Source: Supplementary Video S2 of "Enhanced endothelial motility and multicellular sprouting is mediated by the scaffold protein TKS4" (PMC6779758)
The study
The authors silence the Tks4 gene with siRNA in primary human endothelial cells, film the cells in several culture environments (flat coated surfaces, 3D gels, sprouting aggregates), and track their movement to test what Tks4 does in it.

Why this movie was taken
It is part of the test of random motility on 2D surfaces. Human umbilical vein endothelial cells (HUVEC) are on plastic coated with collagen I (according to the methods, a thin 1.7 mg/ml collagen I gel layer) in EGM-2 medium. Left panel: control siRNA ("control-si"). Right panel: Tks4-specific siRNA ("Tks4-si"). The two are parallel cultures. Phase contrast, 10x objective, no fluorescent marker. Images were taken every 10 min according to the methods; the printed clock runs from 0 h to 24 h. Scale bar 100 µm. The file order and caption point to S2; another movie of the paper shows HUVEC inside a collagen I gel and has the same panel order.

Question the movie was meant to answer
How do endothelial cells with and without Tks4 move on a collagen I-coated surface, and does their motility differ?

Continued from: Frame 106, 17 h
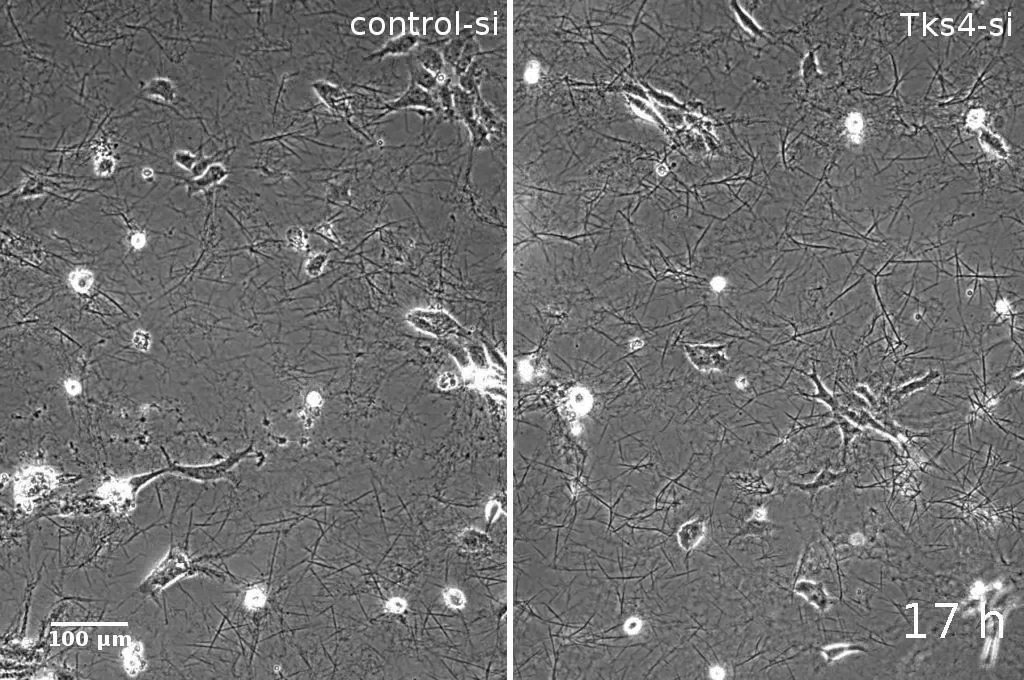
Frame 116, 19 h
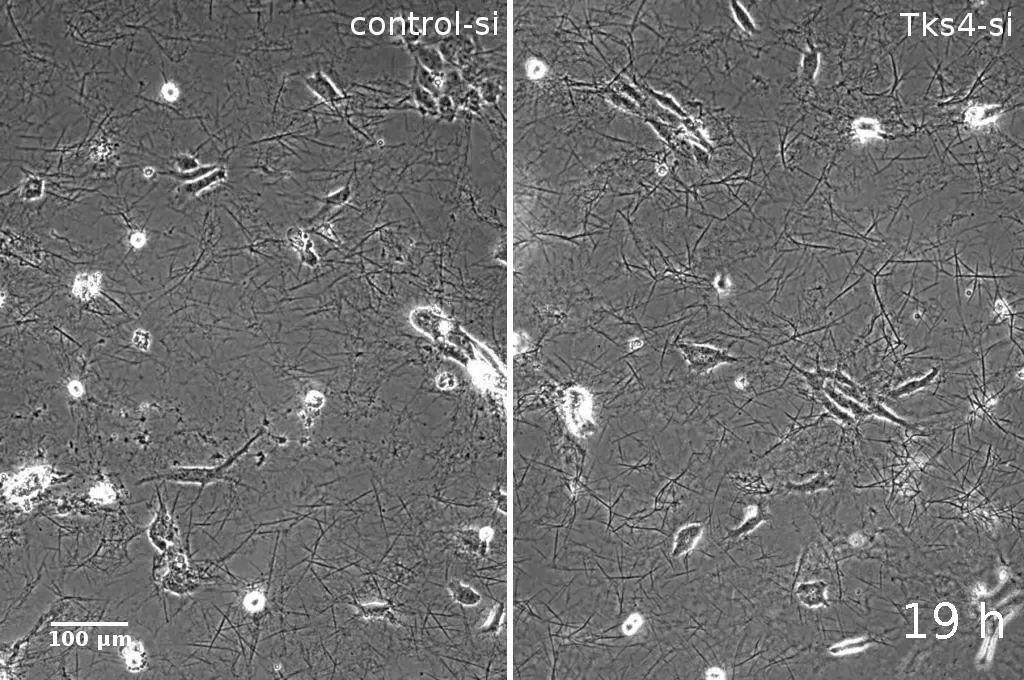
Endothelial cells in both cultures now convert contracted shapes into spindles, and one control-si cell really changes place. The lower-left chain loses two cells. Its outermost cell breaks its link early, briefly forks its trailing end, and stretches into a free spindle about 170 µm long whose far end barely advances, so it gains length more than distance. A second cell then flattens out of the rounded chain end, detaches by about 18 h, and crawls some 45 µm in about an hour until it touches the ragged bottom cell. Spreading first, then releasing the old neighbours, is what adhesion-driven crawling would predict. Two lower-right balls flatten one after the other, while an upper-left cell rounds, re-spreads and rounds again. Late on, the upper-right cluster withdraws its arm and compacts, probably through shared myosin tension.

In Tks4-si, the former V-shaped group settles into parallel spindles, an upper-right two-lobed ball re-spreads without two clear daughters, and a small lower ball polarizes. A Tks4-si cell that had stayed a compact ball since the start loses its round shape after about 18 h. The left cluster merges into one lobed mass. Polarization thus persists with Tks4-si, with no visible speed difference.

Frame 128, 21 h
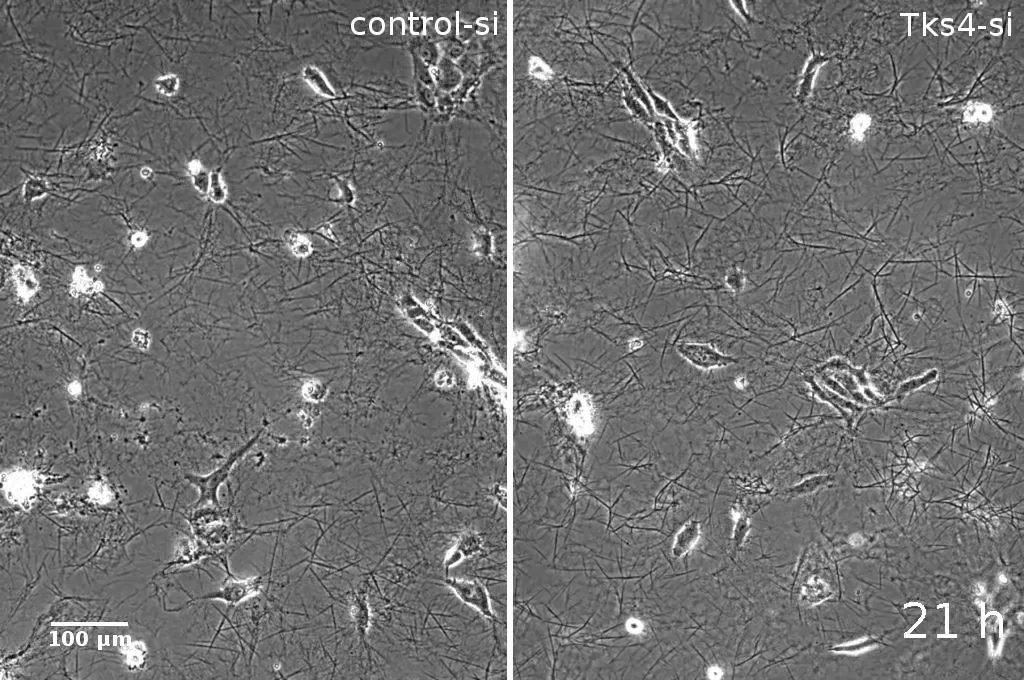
Endothelial cells in both cultures now turn more of their protrusion into contact with neighbours, while contraction continues. In control-si, the free spindle retracts its rear arm by about 60 µm and grows a side branch that reaches the bottom group by about 20 h. Its far end stays anchored, so it re-polarizes without travelling. The nearby ball spreads within about 20 min, shifts slightly and extends processes to the group's other side, making a multicellular chain. Cadherin contacts probably stabilize it, although phase contrast cannot show junctions. Three parallel control-si cells contract into a clump, then reopen as two upright cells beside a ball, and the upper-right cluster flattens.

In Tks4-si, the cell that sat as a ball for its first 18 h now lies flat as a short spindle and shifts some 25 µm, so its long rounding was neither death nor permanent failure to adhere. The former V-shaped group shifts from parallel spindles to a compact, rounded-edged array, and the top group narrows and turns steeper, probably through shared tension. A top cell rounds for about 30 min and becomes a spindle again; division is possible but two daughters are not resolved. Reshaping and contact thus persist with Tks4-si, without a clear speed difference.

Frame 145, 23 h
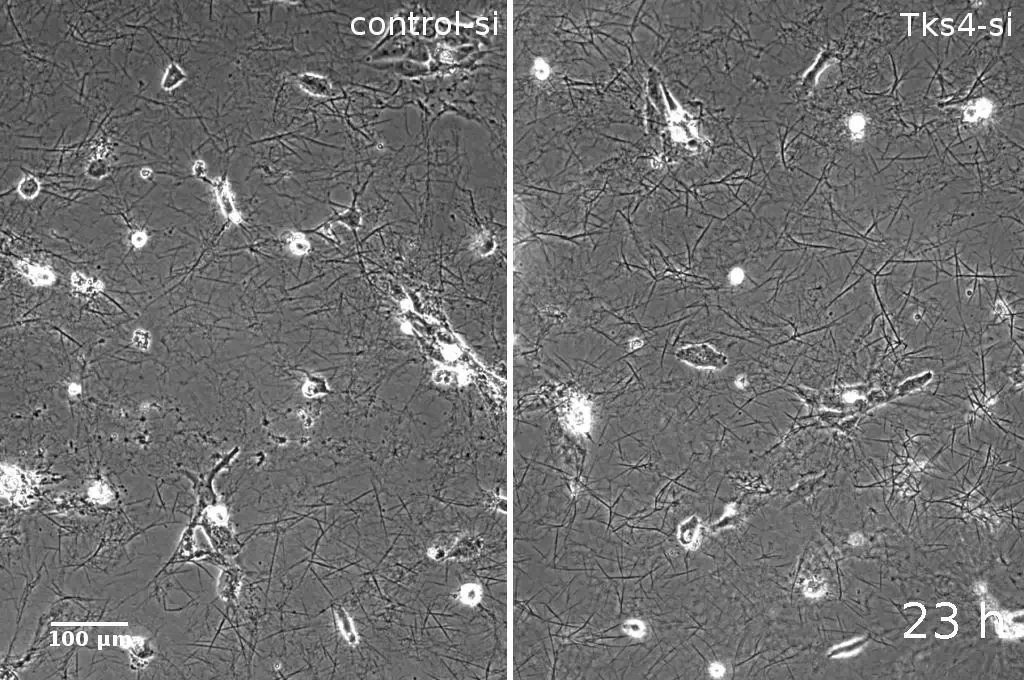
Contraction regains the upper hand in control-si, where round cells become more frequent, and even long-held adhesions give way. The cell above the bottom group keeps its distant tip anchored for most of the interval, then withdraws it by roughly 45 µm near 23 h, as a group member becomes a bright ball and a gap opens among its neighbours. Myosin tension probably breaks the tip's integrin grip while the cell contacts mostly hold. The group's lowest cell rounds early, stays a ball for over an hour, then re-spreads; mitosis is possible, but no daughters are resolved. A lower-right spindle also contracts to a ball, and several cells in the right-hand chain round up.

Individual Tks4-si cells contract too, although round cells do not become more frequent there. The former V-shaped group elongates sideways before one member balls up, and the top group contracts into brighter bodies. The cell that had flattened after 18 h as a ball rounds again at about 21 h and stays round, so its spreading lasted only some 2-3 h. Contractile remodelling persists with Tks4-si, while net travel remains modest in both cultures.

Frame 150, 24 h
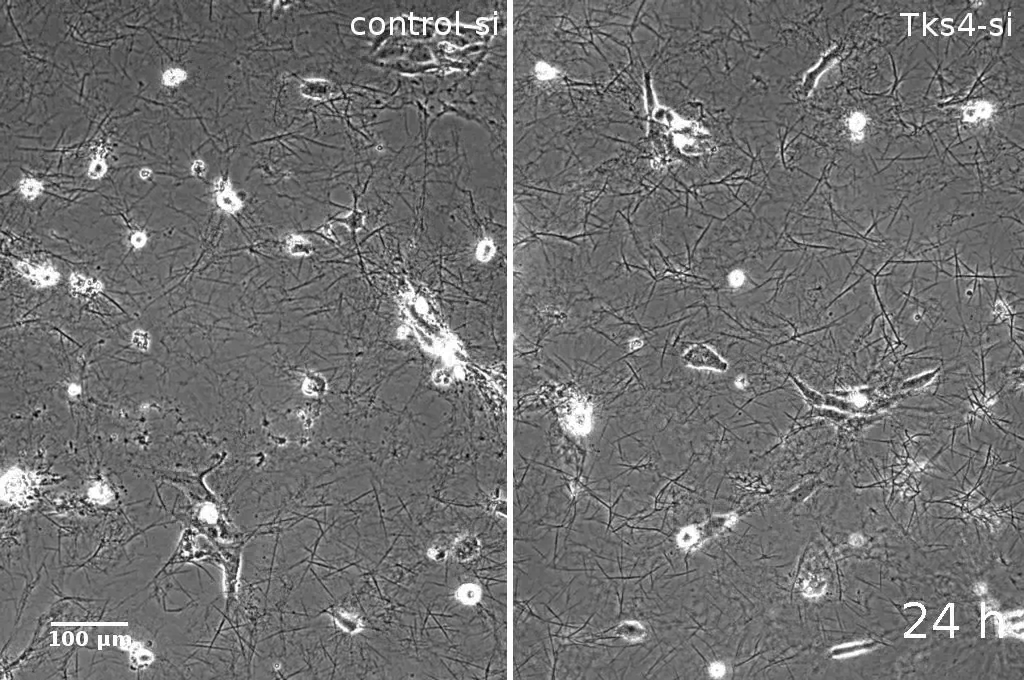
Control-si cells end the film with a burst of contraction, while a few cells in each culture still polarize. The triangular cell at the top rounds within about 20 min, puts out a ball-like lobe and draws it back in, and an upper-left cell also turns lobed. Blebbing from high myosin tension is likely, since no separate daughters appear. A ragged cell at the right edge and another upper-left cell become balls, an elongated pair below the top cell shortens to a compact body, and the right-hand chain compacts. In the bottom group, the upper process retracts its tip some 20 µm while the lowest cell lengthens into a spindle.

In Tks4-si, the former V-shaped group stretches into a shallow arc with two opposed arms, the top group keeps one slender process as its other cells bunch, and one lower cell rounds while another flattens. No comparable burst of rounding appears there.

By eye, Tks4-si endothelial cells retain protrusion, contraction and neighbour contact on collagen over 24 h. Small speed differences would need tracking, and residual Tks4 or related Tks5 could compensate.

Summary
Human umbilical vein endothelial cells crawl by gripping collagen through integrins, protruding with actin and pulling in the rear with myosin. Those processes are known from other work; phase contrast shows only their results. At 0 h, many cells in both cultures are round and weakly attached. Isolated round cells fall from about 13 per culture in the first two hours to about 5 by 3-5 h, at the same pace with either siRNA, as cells flatten, send out arms or become spindles. One Tks4-si cell probably divides between 1 and 3 h. By 8 h, long spindles are more common, but they often lengthen at one end while the other stays anchored. From 10 to 19 h, cells repeatedly retract and re-spread. Real travel is occasional: the central control-si spindle moves near 12 h, but its fronts before and after collapse back, and near 18 h a control-si cell leaves the lower-left chain and crawls about 45 µm to a new neighbour. Neighbours form and break contacts: a Tks4-si group becomes parallel spindles by 19 h and a shallow arc by 24 h, while a control-si chain assembles around 20-21 h. Rounding rises again at 21-24 h in control-si, but not in Tks4-si.

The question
The movie answers this partly. Control-si and Tks4-si endothelial cells both spread, polarize, contract, touch neighbours and move modestly on collagen, so normal Tks4 levels do not seem essential for these behaviours, if the knockdown worked. That contrasts with HeLa cells, where losing Tks4 impaired lamellipodia and spreading (PMC3160312). The 1 h, 6 h, 12 h and 19 h frames show this range in both cultures. As a rough measure, the area marked by cells still overlaps itself by about 65% after 2 h in control-si and 59% in Tks4-si, so Tks4-si cells do not look slower; focus and texture changes also affect those numbers. A modest difference could be hidden: each culture offers one field, cells vary widely, and shape change mimics displacement. The surface matters more visibly. In the companion movie on fibronectin, few cells are round and the same overlap is only 33-36% in both panels, so cells relocate far more there. Tracking across replicate fields is needed. The movie does not show Tks4 loss, and residual protein or Tks5 could compensate. It also says nothing about proteolytic invasion through 3D collagen, where the caption of the companion gel movie reports higher motility with control siRNA.

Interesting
First, cells in both cultures round up and re-spread, sometimes within 10-40 min, mostly without resolved daughters. This suggests unstable adhesion under high myosin tension, perhaps on a soft gel. I am fairly sure of the cycling, but not of its cause. A chromatin reporter would separate mitosis; mild ROCK inhibition or stiffer collagen should reduce the cycling.

Second, long-lived balls have different fates. One Tks4-si ball stays round for about 18 h, lies flat for 2-3 h, then rounds again close by, so it was alive. Another Tks4-si ball collapses within about 20 min just before 15 h, and a control-si ball does so over about 30 min between 9 and 10 h; neither visibly recovers, which suggests lysis. I am sure of these sequences, less so of the cause. Viability dyes, caspase reporters and untransfected controls would separate poor adhesion, death and transfection damage.

Third, the cells cycle through contraction while the visible fibrils stay put: bundles clear of cells, including those near the right-hand control-si chain, shift by no more than about 3 µm over 24 h, apart from isolated patches. Either traction is weak or the thin gel is anchored to the plastic. Confidence is moderate, because fibrils directly under cells could not be followed. Embedded beads with collagen reflection imaging, with and without blebbistatin, would test this and compare Tks4-si.

